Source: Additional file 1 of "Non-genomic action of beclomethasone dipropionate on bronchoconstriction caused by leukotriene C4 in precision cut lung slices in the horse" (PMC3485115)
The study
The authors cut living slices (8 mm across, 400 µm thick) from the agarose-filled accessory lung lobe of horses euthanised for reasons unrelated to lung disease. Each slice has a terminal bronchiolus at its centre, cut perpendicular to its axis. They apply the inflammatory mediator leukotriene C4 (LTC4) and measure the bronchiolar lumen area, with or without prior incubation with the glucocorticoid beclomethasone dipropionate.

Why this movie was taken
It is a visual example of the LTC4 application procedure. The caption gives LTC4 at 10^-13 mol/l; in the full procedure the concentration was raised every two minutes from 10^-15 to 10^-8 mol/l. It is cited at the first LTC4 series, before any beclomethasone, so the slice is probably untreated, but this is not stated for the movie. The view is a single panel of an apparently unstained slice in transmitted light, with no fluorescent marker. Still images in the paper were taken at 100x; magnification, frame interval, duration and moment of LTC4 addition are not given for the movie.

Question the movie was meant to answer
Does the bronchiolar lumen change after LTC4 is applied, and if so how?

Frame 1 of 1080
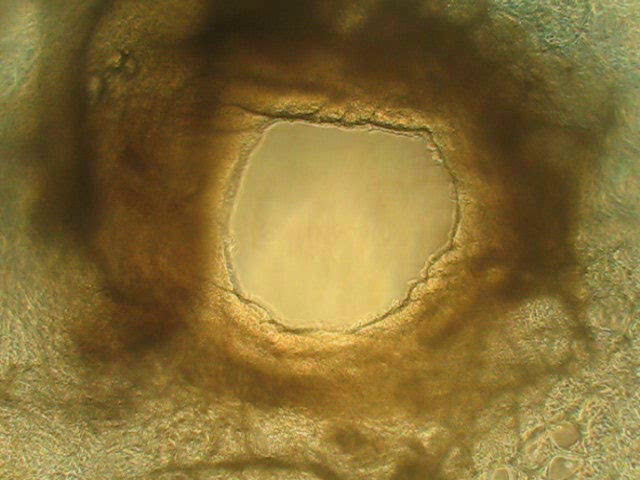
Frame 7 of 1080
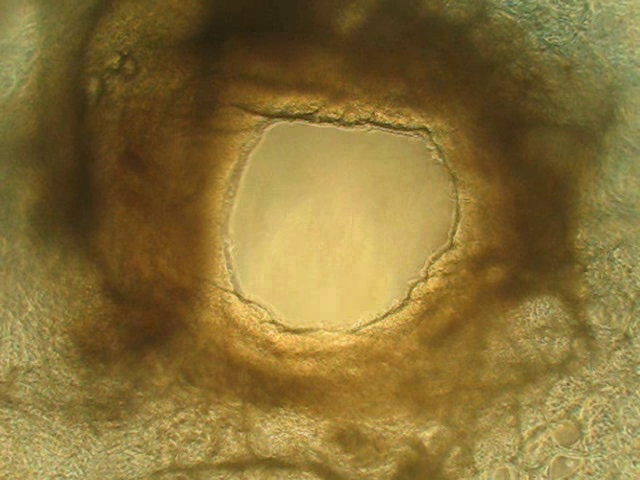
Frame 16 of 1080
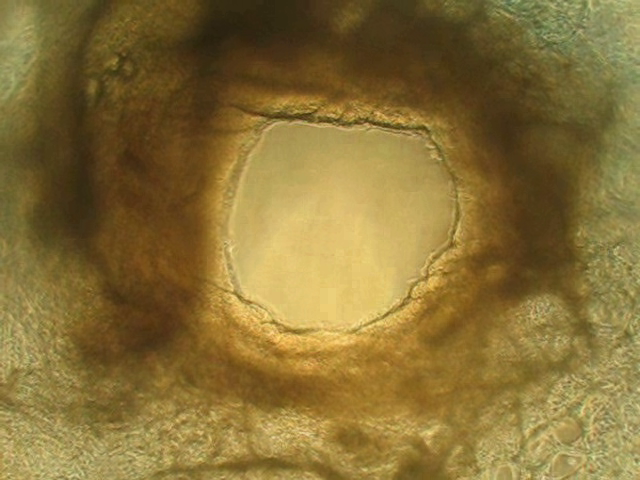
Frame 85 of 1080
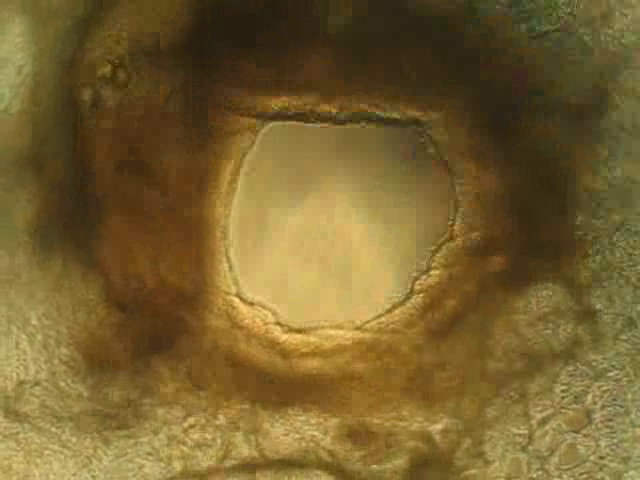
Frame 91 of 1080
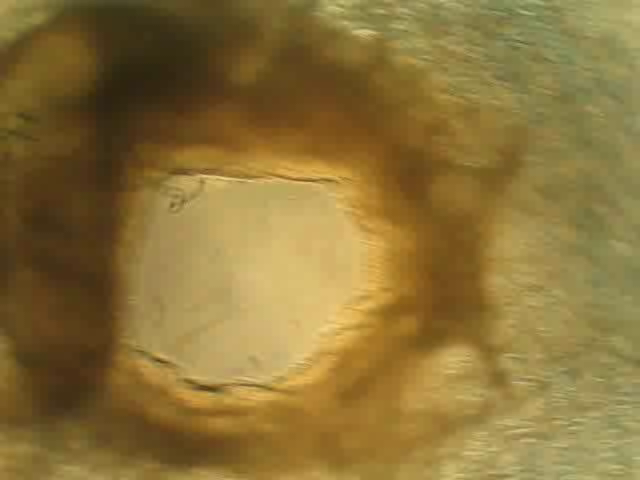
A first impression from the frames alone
The airway turns by about 20 degrees as it contracts, and the two sides appear to turn by different amounts. Seen: the flattened epithelial side swings steadily in one direction during narrowing, and the turning slows as the constriction slows. By rough reading of the contact sheets, the direction from airway centre to the pale pocket on the parenchymal side swings more than that to the pale oval in the dense tissue. Slow turning in the same sense is already present before any narrowing. Inference: purely free rotation would turn all landmarks equally, so part of this may be shear or twist made by the contraction. Obliquely or helically arranged muscle could give torsion, and one-sided anchoring could give bending. Early drift shows that passive rotation also contributes.

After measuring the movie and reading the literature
Lung slice turns while its airway closes oval
In one movie of a horse lung slice, the tissue around a narrowing airway turns by about 20 degrees, and most of the difference in turning between its sides fits the airway closing into an oval; no twist by the airway muscle was detected, but a small one (up to about 5 degrees at the wall) cannot be ruled out.

This is one movie of one slice, with no anchored or untreated control, so the cause of the turning cannot be tested directly.

An airway cut across in a lung slice should close like a drawstring. Here, while the lumen shrinks to 17% of its area, the tissue in view also turns. The first reader asked whether muscle twists it, since the two sides seemed to turn unequally.

The turning is real: 701 of 709 tracked tissue points swing counter-clockwise, median 21.9°, and regions differ (17.6 to 26.6° among the trusted ones). The pocket side swings over 30°, tissue at lower left and upper right only 3-14°. A synthetic movie with known rotation and torsion was recovered within a degree.

Torsion should turn the wall more than distant tissue. The fitted wall excess is 0.6°, with a 95% range of -2.1 to 4.7° (up to ±5° in variants). Torsion is thus not detected, though a few degrees could hide. Near the wall, the unequal turning has instead two maxima and two minima around the circle, a pattern explaining 76% of the variance there. That is what an oval closing does: landmarks swing towards the long axis. Lumen outlines plus the tracked mean turn give a swing growing from 3.1 to 13.9°; tissue shows 3.4 to 14.6°. This is a consistency check, since the mean turn is an input and wall points follow the lumen. It is imperfect: phase is off by 7-16°, a one-sided term of 5-7° remains, and in the outer field a one-sided pattern fits almost as well.

The mean turn looks like a loose slice moving. Frames 1-47 show a 2.5° turn, equal on all sides and without strain; after pipetting another 2.2° occurs with almost no narrowing. But the early turn nearly stopped at frames 47-61, and later turning slows with the narrowing, lagging it. So contraction may help to turn the slice about an off-centre support. Camera rotation in the early frames is unlikely but not excluded.

The paper's text mentions neither turning nor a hold-down, and none of its three figures plots it. The nearest study, in mouse slices, used a mesh and washer and warned that unrelated slice movement alters displacements. What is new is only the size of these motions in one equine slice.

Verdict: observation confirmed. Oval-closing shear and whole-slice turning are supported; muscle torsion is not, above about 5° at the wall in this plane. An anchored slice imaged on both faces would decide the rest.

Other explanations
Torsion by oblique or helical muscle: predicts extra turning at the wall falling as 1/r². Fitted wall excess is 0.6°, with a spatial block-bootstrap 95% range of -2.1 to +4.7° (709 points in 75 blocks; -4.9 to +5.4° over the variants tried). Moving the end centre by 15 px shifts it between -1.2 and +2.3°. So torsion was not detected, more than about 5° is disfavoured, and smaller torsion or twist through the slice depth is open. As main cause 4%. 
One-sided anchoring or bending, with contraction turning the loose slice about an off-centre support: for it, the fitted pivot lies well below or below-left of the lumen, turning and area share a time course (r = -0.97, a check, both monotonic) and a one-fold term exists; against, turning occurs without contraction and lags it (contraction fastest at frames 155-195, rotation at 235-275). About 40% as a contributor. 
Camera or stage rotation: the early pivot is close to the image centre as well as the lumen; weak evidence against. About 10% for the early turn; it cannot make unequal turning. 
Tilt, defocus or tissue sliding under the dark left mass: real locally (stretch 0.39-1.23, residual 10 px); about 20% of regional differences. 
Tracking error: small in the synthetic test and landmarks stay on recognisable features by eye.

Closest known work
Nearest: PMC4989902 (opened), optical-flow displacement and strain maps in contracting mouse lung slices. Same: dense tracking round a constricting airway; it states that slice movement unrelated to contraction alters displacements but not strains, and it holds slices with a nylon mesh and washer. Differs: mouse, methacholine, strains described as essentially radial and circumferential; no rotation or two-fold swing in the passages read. Left as new: only the measured size of the turn and of the oval swing in this one equine slice. 
PMC7960642 (opened): slice mechanics model; notes helical muscle but assumes axisymmetry and no torsion. Here no torsion was detected, while the oval closing departs from axisymmetry. 
PMC8505749 (opened): helical winding of airway muscle; no slice rotation in the passages read. 
PMC4167544 (opened): sheep slices immersed in wells for video, a Teflon ring mentioned only for electrical stimulation.

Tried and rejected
A first torsion limit of about 2°, based on bootstrap of single points (inner minus outer 1.2±0.4°), was withdrawn: points are spatially correlated, and block resampling gives about ±5°. 
Lumen segmentation before frame 89 fails from shading; tissue area ratios used instead. 
Near-left dense tissue rotation (9.6°) not trusted. 
Rotation-area correlation rejected as proof of coupling: both monotonic. 
Registration across the pipetting jump (87 to 115: about 1°, correlation 0.71; the pieces 87-95 and 95-115 give -1.5 and +2.5°) not used for a cumulative turn. 
Two searches aimed at twist, torsion or helical muscle, one at slice movement and one at twisting bronchioles returned no title or opening reporting contraction-driven turning; this is not proof of absence.

